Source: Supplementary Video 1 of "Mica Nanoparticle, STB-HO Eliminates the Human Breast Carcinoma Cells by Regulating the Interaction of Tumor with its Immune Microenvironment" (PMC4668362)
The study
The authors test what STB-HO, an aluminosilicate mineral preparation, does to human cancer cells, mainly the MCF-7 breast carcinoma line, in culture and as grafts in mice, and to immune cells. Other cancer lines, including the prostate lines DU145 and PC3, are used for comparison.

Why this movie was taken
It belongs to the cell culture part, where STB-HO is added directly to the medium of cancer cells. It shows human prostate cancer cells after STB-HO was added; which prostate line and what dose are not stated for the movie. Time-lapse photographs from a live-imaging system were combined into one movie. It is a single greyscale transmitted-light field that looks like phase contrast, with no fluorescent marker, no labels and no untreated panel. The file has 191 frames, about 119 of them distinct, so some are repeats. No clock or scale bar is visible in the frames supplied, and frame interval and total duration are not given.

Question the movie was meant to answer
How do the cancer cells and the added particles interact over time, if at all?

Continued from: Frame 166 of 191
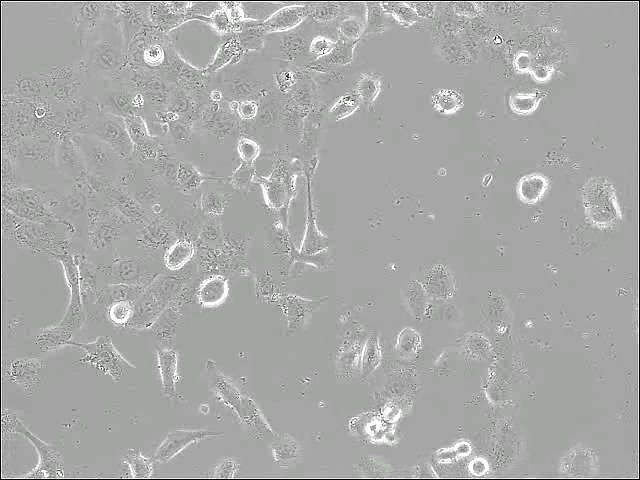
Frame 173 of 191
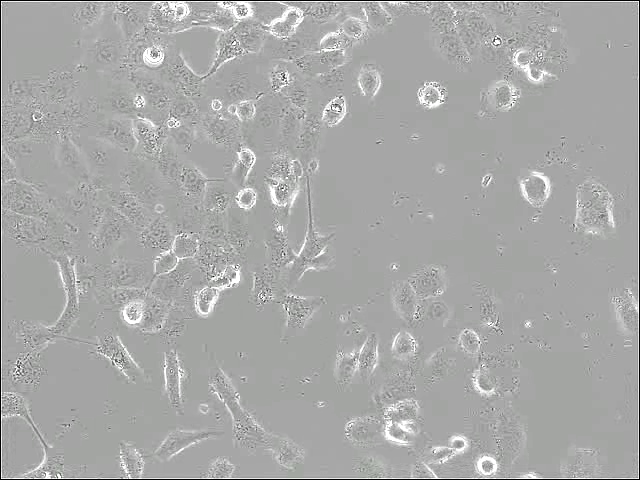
The tumour cells pass through another cluster of likely divisions, so the latest rounding at the sheet's lower margin was mostly preparation for mitosis. The upper of the two rounded cells there splits first into two similar-sized bodies, which quickly lose refractility and flatten against each other, as daughters rebuilding adhesions would. The larger oval below stays smooth a little longer, pinches into a dumbbell and then elongates as two bodies. This corrects my adhesion-loss reading of that oval. Along the top, an elongated cell rounds and becomes two-lobed, probably by the same route, while a sheet cell beneath a pear-shaped neighbour has just balled up.

Near the lower edge, the uneven lobes resolve into fewer bodies, one flat and granular. Some of that cell's material therefore respreads, arguing against outright disintegration, but abnormal division remains possible. The hanging upper cell also flattens. The isolated round cell shifts with particles or granules still beading its rim, and the uncontacted patch stays, so division again proceeds with mineral present.

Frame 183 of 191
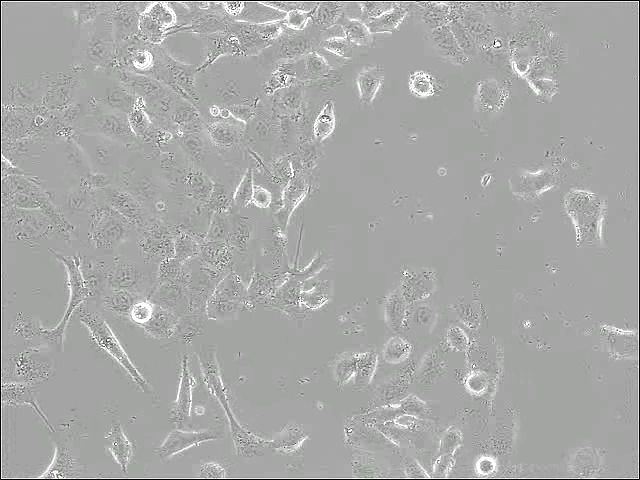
The tumour cells move mainly from rounding back to adhesion, strengthening several division readings. At the sheet's lower margin, the two bodies from the large oval hold their dumbbell form, then lose refractility late and flatten into the margin; the pair above fades into the sheet sooner. Daughters rebuilding adhesions would do this. Near the lower edge, the uneven lobes open into flat, overlapping bodies with taut edges, which argues further against lethal breakup, although abnormal division remains possible. In the upper sheet, the cell that had condensed to a small bright ball early in the movie loses its bright rim and flattens, so it evidently survived.

The balled-up sheet cell moves against its pear-shaped neighbour and stays round while that neighbour spreads, so it has not visibly divided. On bare substrate, the broad round cell flattens, while the large granular cell pulls its flanks into bright concave edges, probably under actomyosin tension.

At the sheet's margin, the long, taut process loses its upper contact and shortens as its cell draws closer to its neighbours. The isolated round cell shifts again with its granular rim, while the unmoving refractile particle and the uncontacted speck patch remain. Readhesion thus proceeds with mineral present.

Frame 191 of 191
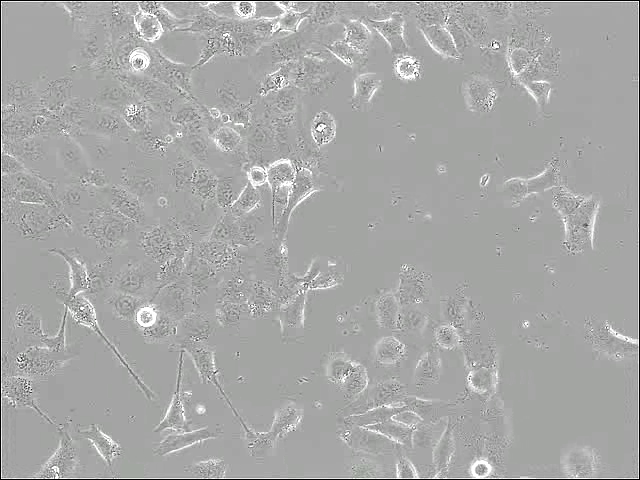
The tumour cells end the movie still crawling, contracting and making contacts. At the sheet's margin, the long taut process is gone within a few frames; a neighbouring margin cell then contracts abruptly into a bright arch on a thin tail, probably by actomyosin pulling on released adhesions. The balled-up cell beside it stays round and undivided. Below the sheet, a spindle crawls up to its neighbour and trails a long, thin tail, while on bare substrate the broad cell narrows, reaches the large granular cell and pushes a process over the second speck patch, untouched until now. The granular cell keeps its granules as its flanks contract.

The isolated round cell carries its granular rim to the cells above. The upper carrier, now lens-shaped, rounds with a refractile body still over its centre, where its aggregate has stayed since moving in from the rim; a particle in a vacuole would look like this. The unmoving refractile particle remains.

Overall, cells reach for, gather and carry probable mineral without visible widespread death, and some apparently divide. Uptake is suggested but remains unproven, and without an untreated panel slower growth or subtler harm cannot be judged.

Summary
Prostate carcinoma cells live by switching between adhesion and contraction: they crawl on adhesive lamellae, round up when adhesions release or mitosis begins, and respread. Frame interval is unknown, so times are frame numbers. At frame 1, spread cells share a substrate littered with probable STB-HO. By frames 26–44, crawling cells look granular and one drags dark aggregates at its rear. Mineral then stays with many cells through shape change, although some contacts fail (54, 74). The clearest capture comes at 100–115: an isolated cell, round and still until then, stretches to a speck patch, covers it and rounds up there with particles beading its rim. At 147–150 another cell takes up a long-fixed particle at its edge. At 138–146 one cell's aggregate moves from its rim to over its body and stays there to 191. Some rounded cells probably divide, most convincingly at 48–64, where two linked bodies separate, and at 151–158 and 173–183, where paired bodies flatten as daughters would. Others only contract: one blebbed violently at 124 and had respread by 131–138, and one that condensed to a small ball at 74 had flattened by 183.

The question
The movie answers this largely. The cells reach for, bind, gather and carry probable STB-HO. The best evidence is the patch that one cell collected (100–115) while a second patch stayed put until a cell reached it at 187–191, the fixed particle that began to travel with a cell once touched (147–150), and aggregates moving with cells (26–44). Frame 1 and the similarly sharp frame 152 show fewer specks almost everywhere; sample areas that no cell visibly crossed keep about half their speck signal and sampled crossed areas about a sixth. Cells are therefore probably not the only cause of clearing, and detachment or compression may contribute. Uptake is suggested by the aggregate moving inward but not proven, because phase contrast cannot separate surface particles from internalised ones. Nor can the movie judge toxicity: widespread death is not visible, but there is no untreated panel.

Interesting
1. One aggregate sits at a cell's rim to 137, crosses it at about 140 and then stays over the cell body through elongation and rounding to 191. It could be engulfed, or carried on top by actin flow. I am sure of the path and moderately inclined to engulfment. Labelled STB-HO with a membrane dye and confocal sections would decide.

2. Particles are reused. One passes between neighbours (70–75), and a particle one cell left behind near 50 is captured by another at 150. Large particles may stay surface-bound and go to the stronger grip. I am fairly sure of both events and unsure of the mechanism. Washing off surface-bound label at intervals would test it.

3. An isolated cell becomes a smooth sphere (138–152), then two bodies (155–160), then one (166), and flattens (183). Failed cytokinesis, leaving a binucleate cell, seems likelier than a bleb drawn back in. I am sure of the sequence and unsure of the cause. Asbestos fibres can block cytokinesis (PMC5355243), but this cell carried no conspicuous mineral. Histone and membrane reporters, with untreated controls, would decide.

4. Long-tailed, spindle-like cells are more prominent below the sheet at 191 than at frame 1. Slow rear release, scattering from the sheet or mineral effects on adhesion are all possible. I am moderately sure of the change, and its cause is a guess. Tail lengths across doses, with paxillin and myosin imaging, would test it.

